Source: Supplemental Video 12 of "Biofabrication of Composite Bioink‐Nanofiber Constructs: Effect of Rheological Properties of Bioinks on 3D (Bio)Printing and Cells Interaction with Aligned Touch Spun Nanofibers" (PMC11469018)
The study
The authors build layered constructs by alternating touch-spun, aligned polycaprolactone (PCL) nanofibers with 3D-printed, cell-laden bioinks. They compare inks of different flow properties (alginate, carboxymethyl cellulose, blends with or without laponite clay) and cells in plain culture medium, and ask how each affects the cells and their interaction with the fibers.

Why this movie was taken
It is the pure alginate case in a set of live recordings, one per ink. Mouse BALB/3T3 fibroblasts in alginate lie in a multilayered construct with PCL nanofibers (mean diameter about 0.44 µm). Imaging is brightfield, 40× magnification, with no fluorescent marker, at 37 °C and 5% CO2, starting directly after printing and lasting 24 h in total. The frame interval is not stated. An opening label reads "Alginate"; the inset at top right is a close-up of a few cells. Scale bar 100 µm.

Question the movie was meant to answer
How do fibroblasts in alginate behave over the first day, in position, shape and contact with the fibers?

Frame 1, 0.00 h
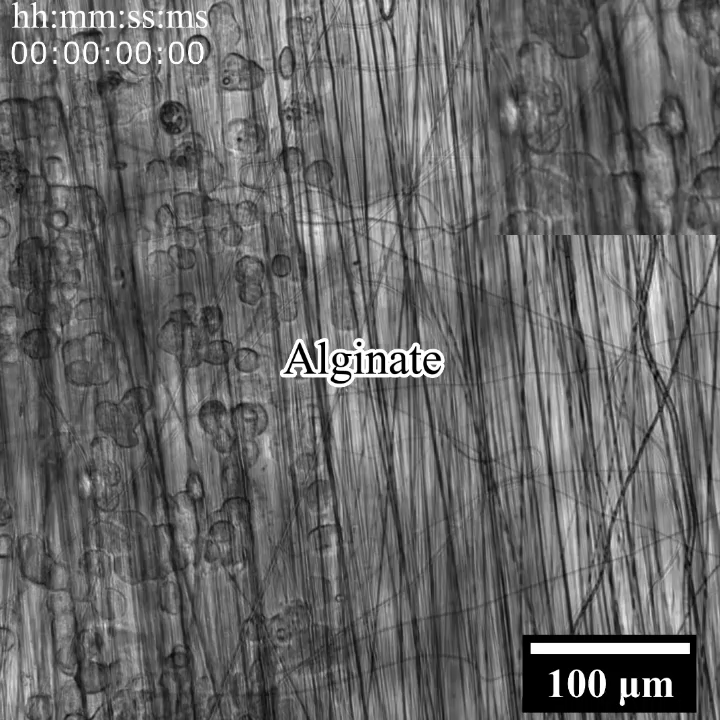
BALB/3T3 fibroblasts are anchorage-dependent cells: their integrins grip adhesive proteins, and actomyosin tension then spreads and elongates the cell. Alginate itself offers no integrin ligand, and mammalian cells lack enzymes to digest it, so in other work fibroblasts held in plain crosslinked alginate typically stay round. The PCL nanofibers are the likelier foothold. Serum proteins can adsorb to them, and aligned fibers usually orient spreading fibroblasts by contact guidance. The recording therefore tests whether the cells stay caged in the ink or reach the fibers, attach and stretch along them.

Just after printing, the fibroblasts are unspread. Most single cells are round, roughly 15–20 µm across, without visible protrusions, as expected for cells recently detached and suspended. Many touch in pairs or clumps, and some larger lobed outlines are probably aggregates. They occupy one side of the field and leave the fibers on the other almost bare, so that boundary is probably the edge of the printed ink. Fibers run mostly parallel, with the thicker lines likely bundles. Cells and fibers overlap in projection, which does not prove adhesion. A few dark, granular cells may be stressed or dying, though brightfield alone cannot establish viability.

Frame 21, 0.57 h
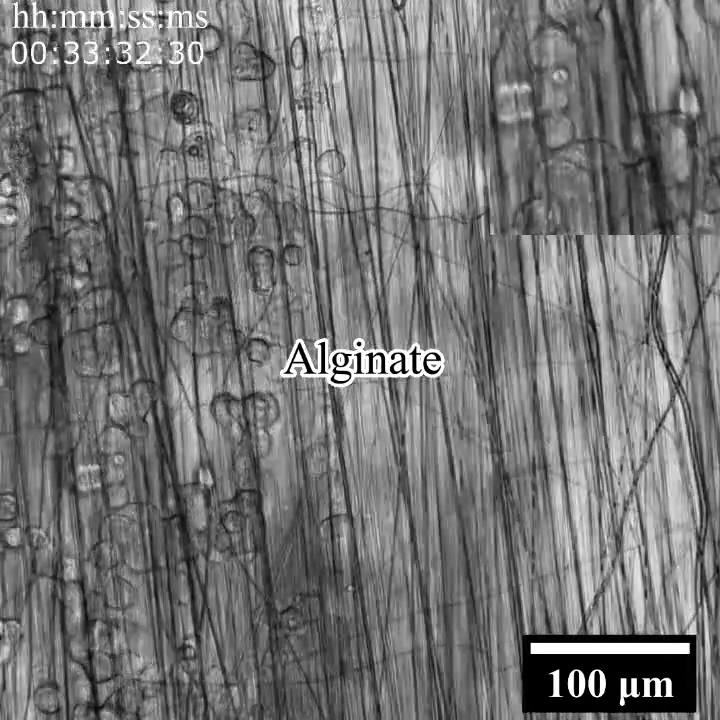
The fibroblasts have not yet begun to spread or migrate. Over about half an hour the traceable single cells stay round and keep their neighbours: the paired cells beside the ink's edge are still together, and the fibers beyond that edge remain nearly bare. Cells and fibers shift together by nearly 10 µm, mostly late in the interval, so this is passive movement of the construct (probably gel swelling or settling, or stage drift), not crawling. Many cells also become paler with bright centres while some thin crossing fibers fade. That fits a change of focus, so it says nothing about viability or adhesion.

On adhesive surfaces, fibroblasts often start flattening within this time. The delay here fits cells held in alginate with too few integrin contacts to build traction, but recovery from detachment and printing could also explain it. None has visibly elongated along a fiber, although fine protrusions could be hidden among the fibers.

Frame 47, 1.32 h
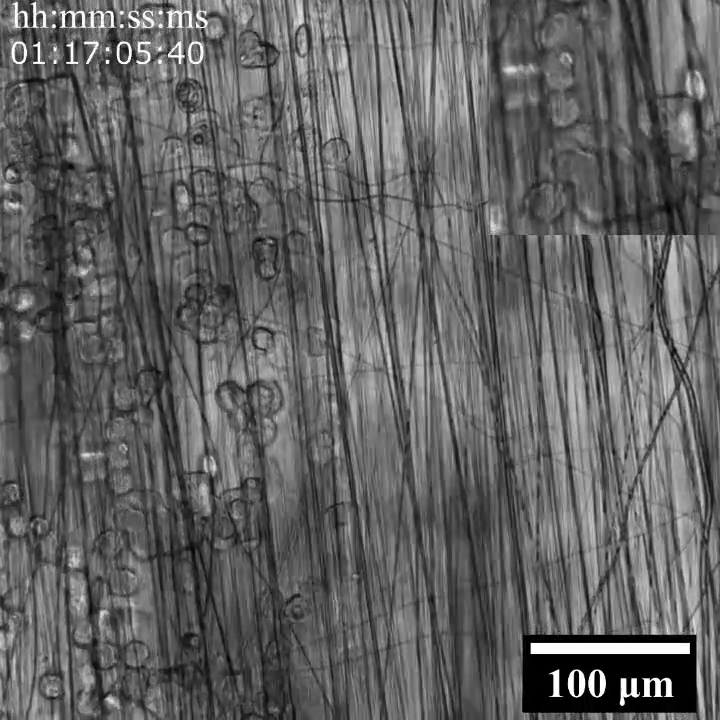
The fibroblasts are still not spreading. More than an hour after printing, every cell that can be followed is rounded, with no visible lamella or taper along a fiber. The heart-shaped pair, the nearby clump and the single cells at the ink's edge keep their neighbours, and the bare fibers have gained no cells. This persistence strengthens the idea that the ink cages the cells and offers little integrin grip, though slow recovery from printing remains possible. The clump's round members look more distinct, probably because focus has shifted.

Cells and fibers move together by about 8–9 µm, gradually and mostly along the fibers. The shift is the same in the cell-laden ink and among the bare fibers, so the construct moves as one body, by stage drift or overall settling, and the gel does not visibly stretch or rotate. Crawling cells would change position relative to each other and the fibers; these do not. Shared movement fits mechanical coupling through the gel, but does not demonstrate adhesion.

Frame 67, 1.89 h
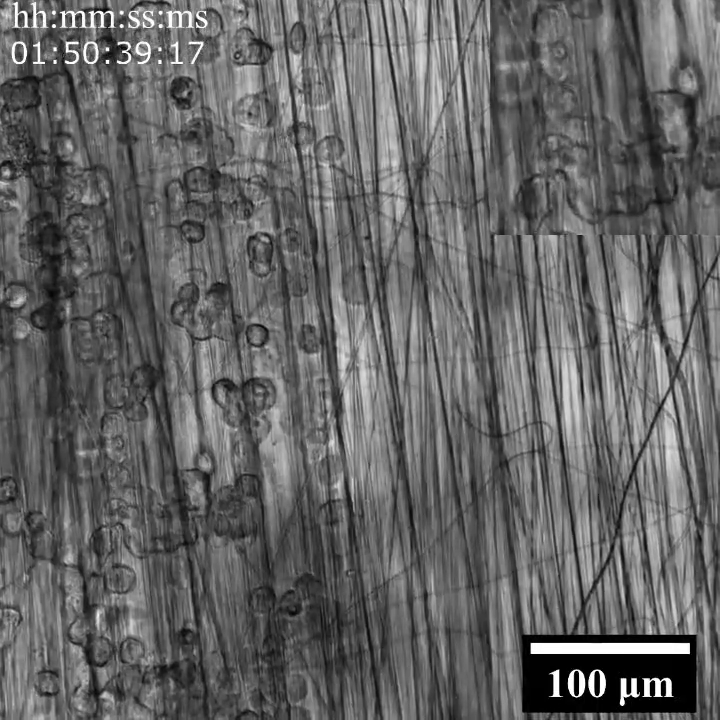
The fibroblasts are still round and caged nearly two hours after printing, in this newly sharpened plane as well. Around 1.6 h the focus jumped to another depth, then partly drifted back. Cells along the ink's edge and near its lower end became distinct in that single step, too abruptly for migration, so they were probably already there at another depth. None shows a lamella or a taper along a fiber, which suggests that the lack of spreading is not confined to one layer.

The heart-shaped group and nearby single cells keep their arrangement, displaced together by only about 3–5 µm. The neighbouring clump looks more open and lobed, but this is probably a different optical section through it, not cells separating. The looped fiber among the bare fibers also appeared with the focal jump, so it is probably a slack PCL strand and gives no evidence of cell traction. Weak adhesion in alginate remains the likelier explanation, with slow recovery still possible.

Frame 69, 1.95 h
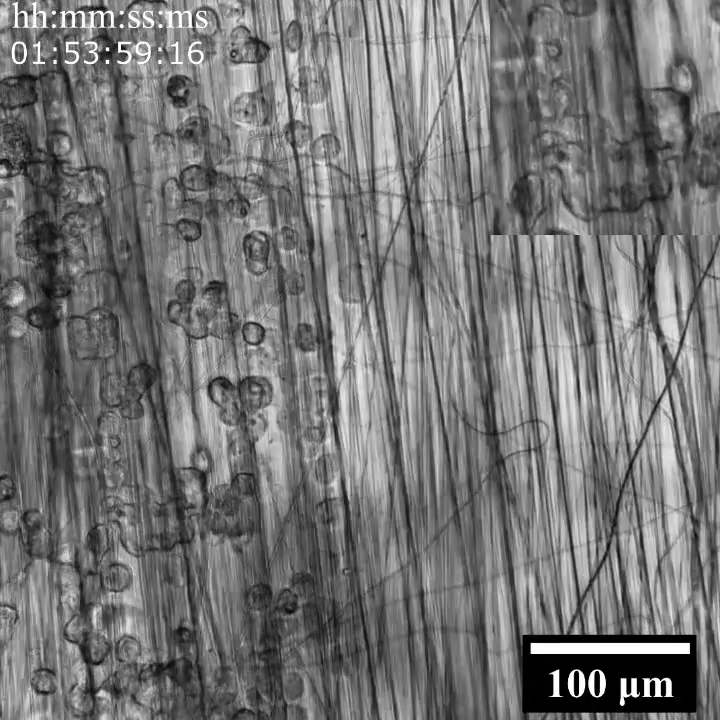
The fibroblasts remain round and caged, with no detectable spreading or crawling over the 3 min 20 s that the movie's clock records. The heart-shaped group, the clump above it and the single cells at the ink's edge keep their arrangement and show no new taper along a fiber. So short an interval would reveal little spreading even in adhering fibroblasts, so it adds almost nothing to the choice between weak adhesion in alginate and slow recovery from printing.

Cells and bare fibers shifted together by only about 2–3 µm, mainly in one early step, which fits a stage or construct displacement, not cell traction. Thin crossing fibers and some cell outlines sharpened in the same step, so the focal plane changed again. The clump's round members are more distinct in this plane, which supports the earlier reading that its open, lobed look came from the optical section and not from cells separating.

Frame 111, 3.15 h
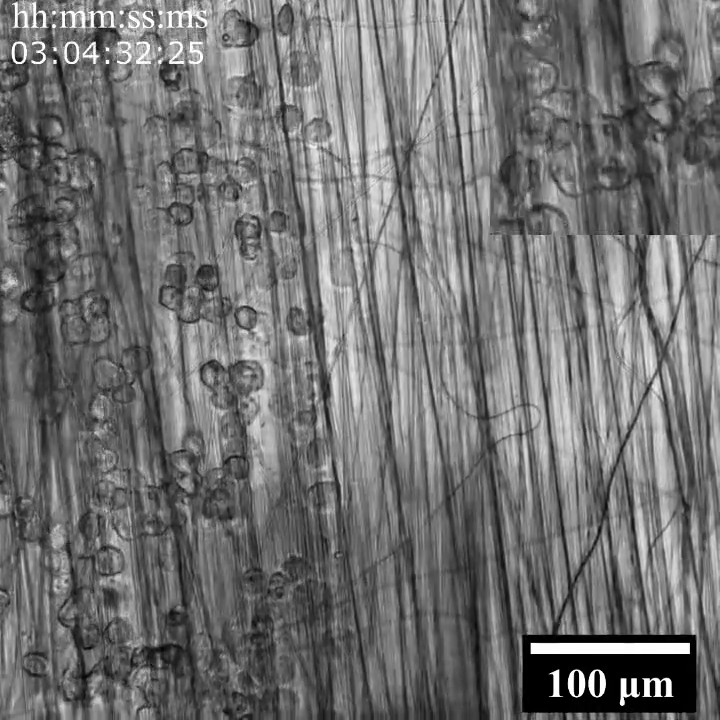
The fibroblasts remain unspread at about 3 h by the movie's clock. In the study's own plain-medium recording, many fibroblasts on aligned fibers were already spindle-shaped by then, so these fibers can support spreading. Here no traceable cell has a lamella or a taper along a fiber, and none has moved onto the bare fibers. This makes slow recovery from printing less convincing, and too little integrin grip in the alginate cage more likely.

The large lobed outlines now resolve into tight groups of round cells: one squarish outline holds four, and the clump above the heart-shaped group shows five or so. This supports the aggregate reading. Several groups resolved over the same period as thin crossing fibers faded, so a focal change explains it better than cells loosening their contacts, though loosening cannot be excluded.

Cells and fibers drifted together by about 11 µm, gradually and almost equally on both sides of the ink's edge. That fits whole-construct or stage drift.

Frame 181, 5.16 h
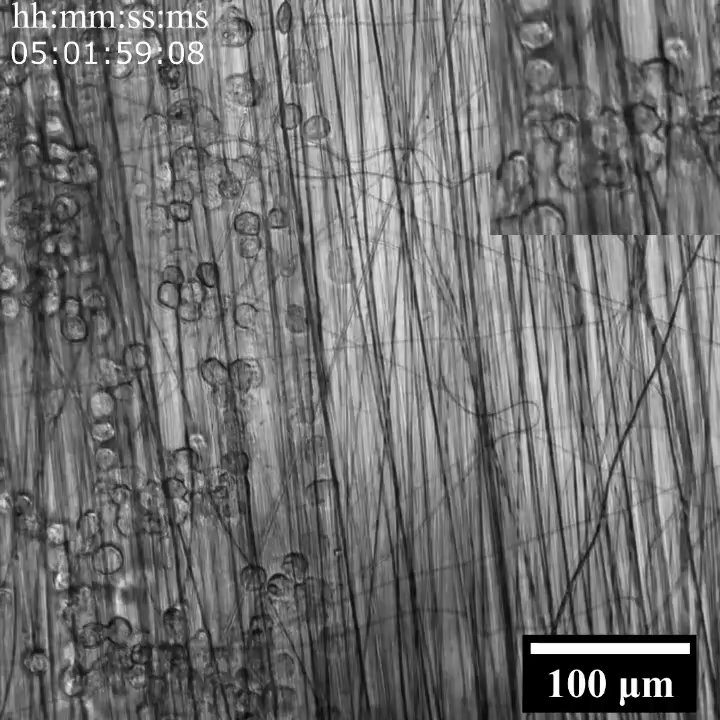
The fibroblasts stay round and caged through 5 h by the movie's clock. None that can be followed has flattened, tapered along a fiber or moved onto the bare fibers, even where fibers pass directly over or under it. Two more hours without spreading further weakens slow recovery as the explanation and favours too little integrin grip, though damage from printing cannot be excluded without a viability marker.

The construct has become mechanically quieter: cells and fibers shift by only about 1–2 µm, against about 11 µm in the previous interval. Early swelling, settling or thermal drift has probably subsided, and the cells exert no traction strong enough to bend nearby fibers visibly.

A slow focal change explains most altered outlines. As thin crossing fibers sharpen, the heart-shaped group's lower cell fades, while a two-lobed outline near the ink's edge resolves into two round cells. That pair was already lobed, so this is not evidence of division.

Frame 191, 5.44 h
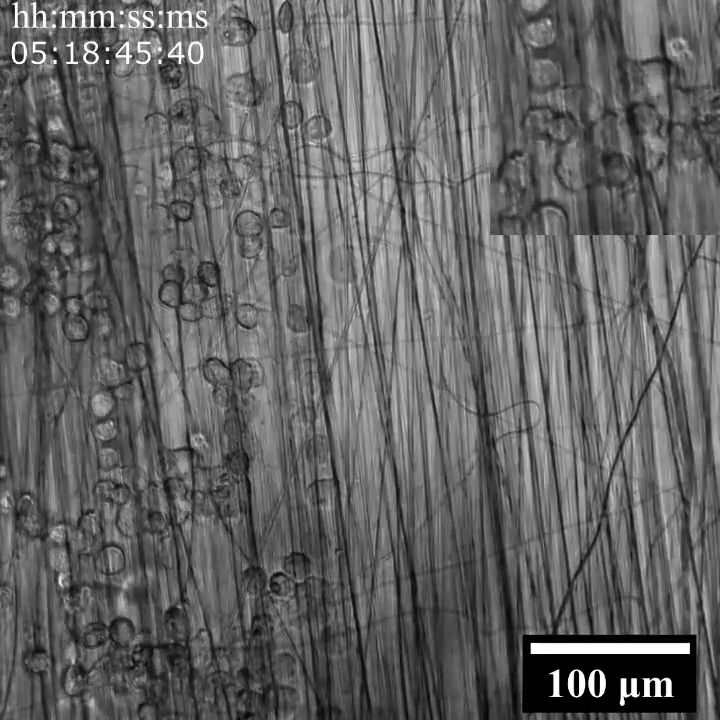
The fibroblasts remain rounded and caged through the 17 minutes on the movie's clock. None that can be followed has a lamella or a taper along a fiber, and the bare fibers gain no cells. So short a stretch only extends the earlier case for too little integrin grip in alginate.

The cells are not necessarily inert. In the crowded group enlarged in the inset, one indistinct cell becomes a dark, round outline, while a nearby arched outline looks squarer. Thin crossing fibers fade meanwhile and rings elsewhere in the ink become more complete, so a slow focal change probably explains most of this. Small cortical contractions or local shape changes within the cage are possible, but brightfield cannot separate them from a new optical section.

Cells and fibers shift together by only about 1–2 µm, which fits a mechanically settled construct with residual drift. No nearby fiber bends visibly, so there is still no sign of traction.

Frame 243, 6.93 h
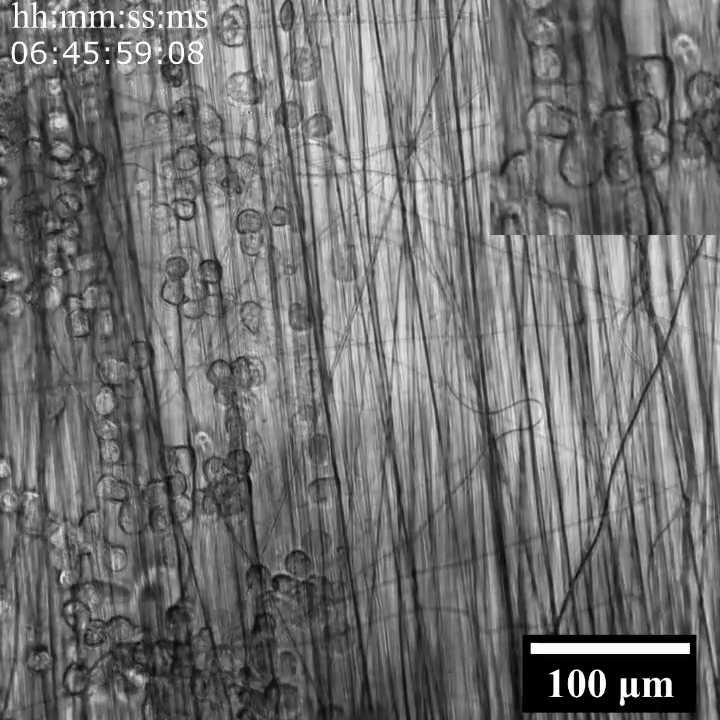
The fibroblasts remain unspread at 6.8 h by the movie's clock, with no lamella, no taper along a fiber and no cell on the bare fibers. Another hour and a half without spreading fits alginate giving too little integrin grip, though printing damage remains possible.

The crowded groups show the most change. In the inset group, outlines gradually become larger and more closely packed, one now teardrop-shaped, and round cells become distinct in the neighbouring clump. Edge cells lose their crisp rings over the same period, so a focal change probably contributes. Cells deforming against one another within a shared gel pocket are also possible. The teardrop does not follow a fiber, so it is not evidence of contact guidance.

Cells deep in the ink, cells at its edge and the bare fibers all shift together by only about 1–1.5 µm. The cells therefore change outline while staying in place, with no sign of crawling and none of the gel relaxing on one side.

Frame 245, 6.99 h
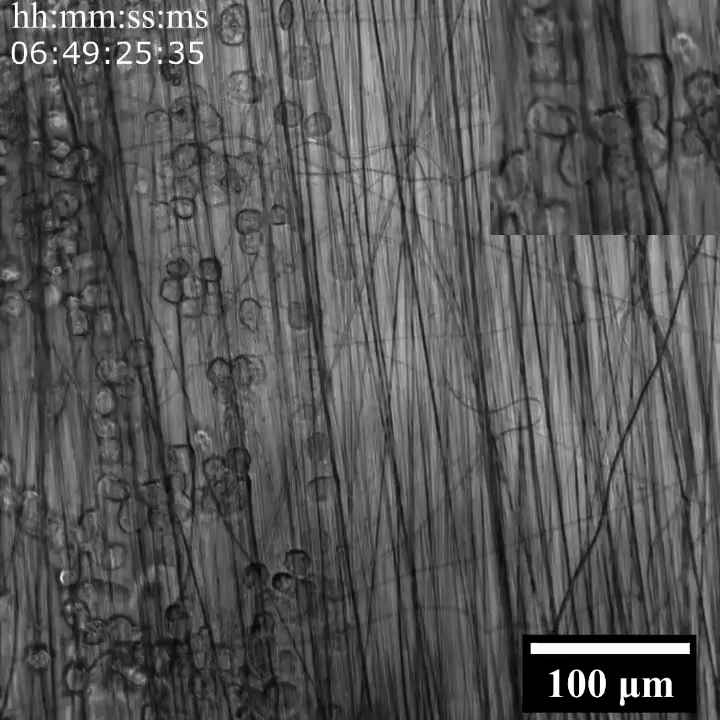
The fibroblasts stay round and caged over the roughly three and a half minutes on the movie's clock. None has gained a lamella or a taper along a fiber, and cells and fibers hold position to within about 1 µm. So short a stretch adds little to the case for too little integrin grip in alginate.

The whole field, bare fibers included, dims by about a quarter while the fiber pattern and the single edge cells stay almost the same. This is mainly weaker illumination, so it does not report cell stress or death. Allowing for the dimming, the inset group's teardrop cell and its rounded neighbours keep their outlines. Only a small border changes: a cell beside the teardrop has a flat, dark upper edge where it was domed before. Cortical tension could produce such a minor change within minutes, but a slight movement of the cell in depth would look similar.

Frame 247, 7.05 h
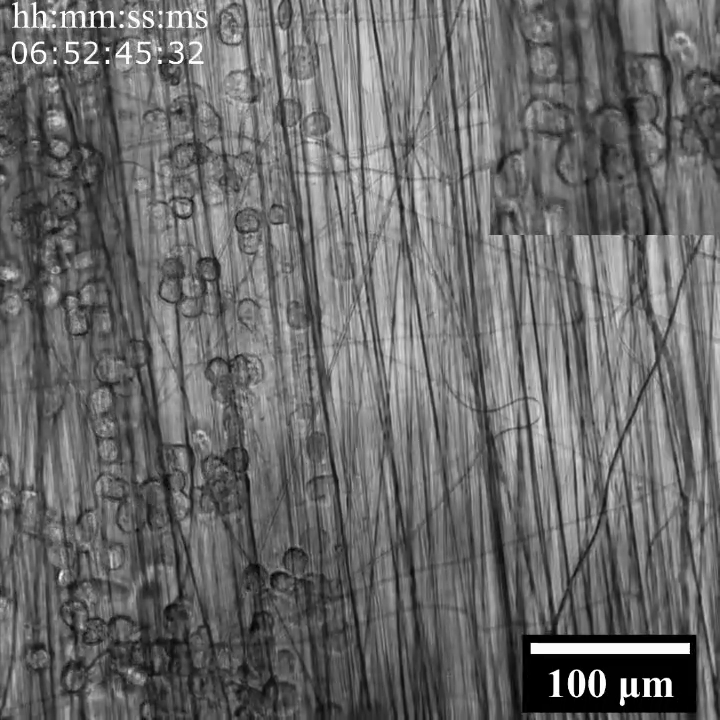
The fibroblasts remain rounded and caged over these 3 min 20 s of the movie's clock. None that can be followed spreads or tapers along a fiber, and cells and fibers shift together by only about 1 µm. So short an interval leaves the case for too little integrin grip in alginate unchanged.

The field brightens again almost to its earlier level, which supports a passing dip in illumination and rules out a lasting response of the cells. The inset group's teardrop cell and its neighbours keep the outlines they had throughout, so the packed, teardrop shape is stable over these minutes and may be real, perhaps from cells pressing together in a shared gel pocket. The neighbour with the flat upper edge is domed once more. This small, quick reversal could be cortical contraction and relaxation, though brightfield cannot separate it from a slight change in depth.

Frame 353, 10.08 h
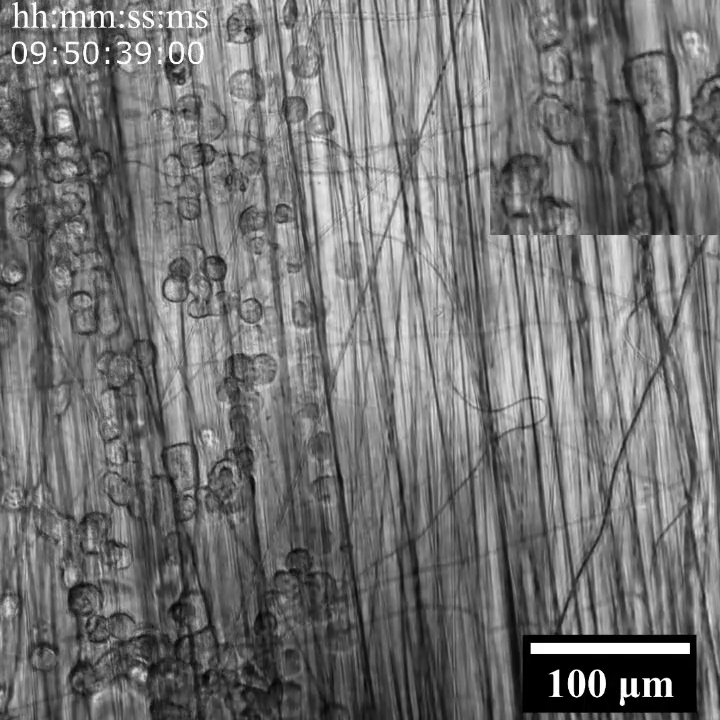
Most fibroblasts are still round and caged near 10 h, and none has moved onto the bare fibers, which keeps weak integrin grip in alginate the leading explanation. The crowded groups change most. In the inset group, the squarish outline gradually becomes a blunt-ended body about 20 µm wide and 30 µm or more long, its sides running with the fibers, while the teardrop cell fades.

This is the first candidate for elongation along fibers. A cell gripping a fiber usually tapers at its tips, however, so this is more probably one or more cells confined between fiber bundles, or a gel pocket. Stacked cells blending in a new optical section is also plausible: thin fibers and the slack loop sharpen as neighbouring cells lose their outlines. Focus similarly clouds whether other clumps, now showing larger lobed outlines, are compacting through cell–cell adhesion.

Cells, fibers and loop mostly shift together by about 3–5 µm across the fiber axis, which fits construct or stage drift, not crawling.

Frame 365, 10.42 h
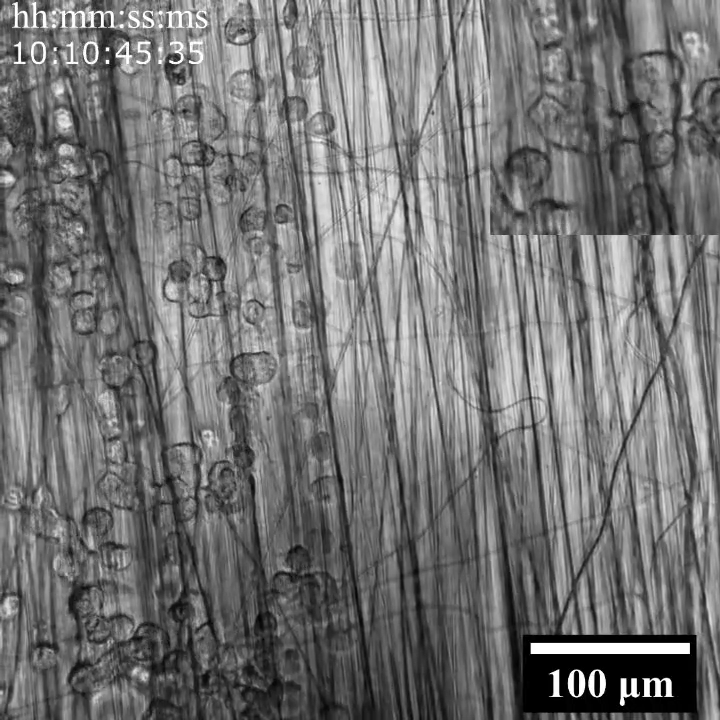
The fibroblasts in the crowded groups are probably rearranging and pressing together within the gel. Over these 20 minutes, the two upper cells of the heart-shaped group, still two-lobed at the start, gradually take on one bean-shaped outline, and the round members of the clump near the ink's lower edge join into a shared scalloped contour. Cadherin adhesion and cortical actomyosin could draw touching cells together this way without any grip on alginate.

In the inset group, the blunt-ended body loses its straight lower sides as smaller rounded outlines appear, while the teardrop cell's region becomes broader and more angular. That weakens the earlier candidate for elongation along fibers and favours several cells packed between bundles.

The bare fibers, slack loop and many edge cells stay nearly fixed and equally sharp, so a field-wide focal change explains less here than before. Cells shifting locally in depth could still mimic merging, and brightfield cannot show whether they fused or merely overlap. No cell spreads or tapers along a fiber.

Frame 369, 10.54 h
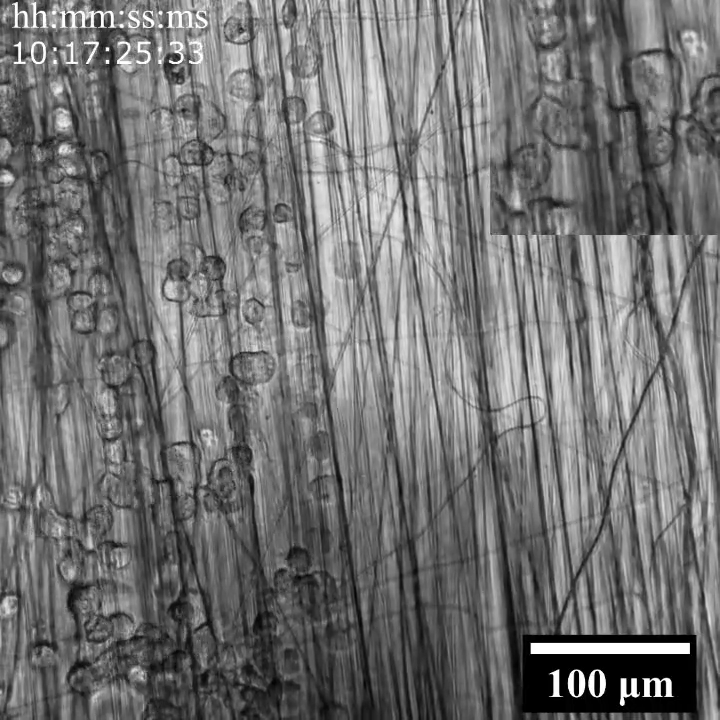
The fibroblasts in the ink stay rounded, and those in crowded groups keep changing outline within these 6 min 40 s. The bare fibers, slack loop and single edge cells hardly change in position or sharpness, so the change lies in the groups themselves: cells altering shape, or shifting slightly in depth within their pockets. Mostly in the second half, the dark round cell at the inset's lower left loses its crisp rim but keeps its size and place, as a small movement in depth would do. The angular cell above it changes its lower border and the blunt body and its neighbours look boxier, consistent with packing between fibers. Farther into the ink, a squarish group resolves into three distinct cells.

The heart-shaped group's upper cells keep their bean-shaped outline, so their apparent merging was not a momentary flicker. A small round member is again distinct in the clump near the ink's lower edge, however, so not every shared contour lasts. No tapered tips or movement onto bare fibers indicate fiber-guided spreading.

